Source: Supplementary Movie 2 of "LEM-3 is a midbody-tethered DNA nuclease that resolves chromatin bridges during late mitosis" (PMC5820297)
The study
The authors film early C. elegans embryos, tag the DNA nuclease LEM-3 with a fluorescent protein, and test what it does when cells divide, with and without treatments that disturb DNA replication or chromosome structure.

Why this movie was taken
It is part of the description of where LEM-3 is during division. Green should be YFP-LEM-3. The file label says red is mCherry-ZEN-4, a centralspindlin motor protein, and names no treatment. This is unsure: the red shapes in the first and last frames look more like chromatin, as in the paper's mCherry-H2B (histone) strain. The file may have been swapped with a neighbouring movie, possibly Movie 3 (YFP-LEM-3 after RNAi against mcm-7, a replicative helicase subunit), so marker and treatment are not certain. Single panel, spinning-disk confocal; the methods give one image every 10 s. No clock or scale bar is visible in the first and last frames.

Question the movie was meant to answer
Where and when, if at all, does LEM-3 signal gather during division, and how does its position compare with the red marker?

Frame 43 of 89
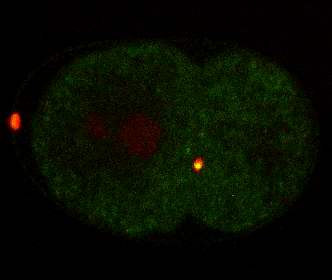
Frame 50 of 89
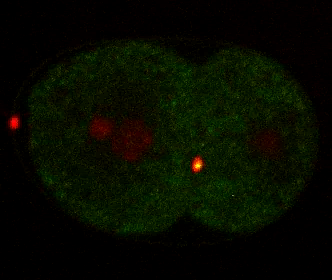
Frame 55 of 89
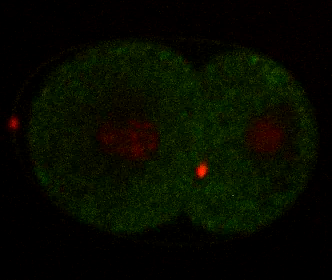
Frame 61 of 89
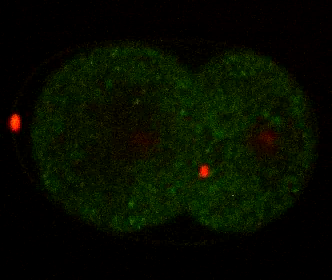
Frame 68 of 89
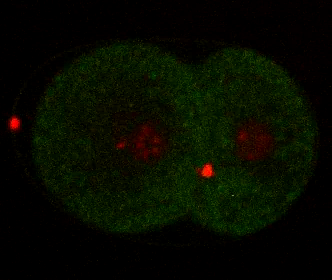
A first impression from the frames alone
YFP-LEM-3 leaves the midbody abruptly while the second marker stays. Seen: the body carries both signals to about frame 51. LEM-3 drops sharply by frame 53 and is near background by frames 55-61, yet the second marker stays strong to frame 89. Cytoplasmic LEM-3 shows no matching drop, so bleaching or dimming of the whole channel explains it poorly. AB chromatin starts to look patchy at frames 53-56, so the loss falls close to the probable start of AB prophase. Inference: LEM-3 may occupy the midbody only for a limited window and then be released, degraded or exchanged, perhaps under cell-cycle control, before the ZEN-4-containing remnant is dismantled. Quenching of YFP is an alternative.

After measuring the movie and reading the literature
DNA-cutting enzyme leaves midbody before ZEN-4
In one two-cell worm embryo the DNA-cutting enzyme LEM-3 fades within about a minute from the midbody left between the daughter cells, while the ZEN-4 signal there stays bright for at least six more minutes; the source paper's Fig. 2a already shows this.

Untested first: there is only one embryo with the ZEN-4 marker, and no z-stack, FRAP, pH-insensitive tag or cell-cycle shift. Why LEM-3 goes, and whether it is released or destroyed, cannot be answered here.

What is seen is solid for that one embryo. The midbody between AB and P1 carries LEM-3 (green) and ZEN-4 (red). Green is above cytoplasmic noise in 21 of 22 frames from 30 to 51, falls fast over frames 51-54, has a weak tail to frame 56, and is above noise in 0 of 33 frames afterwards. Red and cytoplasmic green barely change. Earlier green dips are focus changes, because red dips too; after matching for red, the later frames still have no green. Red is clipped, so a modest fall in ZEN-4 would be hidden. The polar body shows some spill of red into green, but the midbody stays just as saturated once its green has gone.

The marker doubt is settled: the strain has mCherry on both ZEN-4 and histone.

Other embryos narrow the claim. LEM-3 is lost in 2 of 4 opened movies. In Movie 5 it fades over about 200 s while a membrane-marked body remains. In Movie 1 it fades over minutes, vanishes around frames 84-86 and briefly returns. In Movie 3, with an unresolved bridge, it weakens but foci persist to near the end. Movie 8 has no clear first focus. A quick exit is therefore seen in one embryo only.

AB prophase is not a good trigger. In Movie 1 LEM-3 outlasts the start of AB condensation by 15 or more frames, and the control in Supp. Fig. 4 marks LEM-3 beside condensed AB chromatin at 720 s. Acid quenching is unlikely on timing: GFP-tagged midbody proteins go dark after phagocytosis, and the first midbody is taken up about 7 min after the four-cell stage, whereas this loss is at two cells.

The result is already in print. Fig. 2a, by eye the same embryo, shows LEM-3 bright at 400 s, faint at 500 s and gone at 600 s beside bright ZEN-4. Fig. 1e,f and Supp. Fig. 2d plot the limited stay, and PMC11975286 times LEM-3 disappearance. In the passages read, nobody comments on the order of departure. The finding is real but plotted; only its sharpness, in one embryo, is left.

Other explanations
Focus drift (4%): it causes the earlier dips, but there red falls too; matching for red leaves no green in 23 later frames. A small axial offset between LEM-3 and ZEN-4 is not excluded without z-stacks.
YFP quenching by acidification (3%): PMC5087666 shows GFP midbody tags go dark before mCherry ones, but after phagocytosis; P0 midbody internalization is 7±4 min after the four-cell stage, and here the loss is in the two-cell stage. Not tested directly here.
Bleaching of a non-exchanging pool (4%): cytoplasmic green is flat, but that does not exclude it; a fall over 30-40 s after 20 frames of signal is not the expected slow decay.
Energy transfer to mCherry, display or encoding effects (4%): spill exists on the polar body, but midbody red saturation does not change across the drop. Energy transfer is untested.
Swapped file: rejected; TG4266 carries YFP-LEM-3, mCherry-ZEN-4 and mCherry-H2B, and Fig. 2a labels both red markers.

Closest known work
Nearest: PMC5820297 (source, opened): same embryo by eye, same order of loss in Fig. 2a, not discussed in the passages read. What is left as new is only the frame-by-frame sharpness in one embryo.
PMC11975286 (opened in passages): times appearance and disappearance of GFP::LEM-3 foci for many variants and mentions 'premature midbody dissociation' for a LEM-like domain variant; same finite window, no ZEN-4 comparison seen.
PMC5087666 (opened in passages): mCherry::ZEN-4 outlasts ZEN-4::GFP by about 15 min through phagosome acidification; similar look, but later, after internalization.
PMC10131833 (opened in passages): human ANKLE1 largely co-localizes with centralspindlin at the midbody; position, not time of loss.

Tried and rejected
Whole-channel bleaching (flat ring green); focus (matched red); red spill (equal saturation before and after, polar body as control); swapped file (strain table, Fig. 2a); acidification (timing); AB prophase as trigger (Movie 1, Supp. Fig. 4). My earlier wording that frames 55-61 lie within cytoplasmic noise was too strong: frame 56 is above the 99% limit. Movie 3, unquantified before, is now measured and does not show a clean loss. Movie 8 gave no usable first focus.

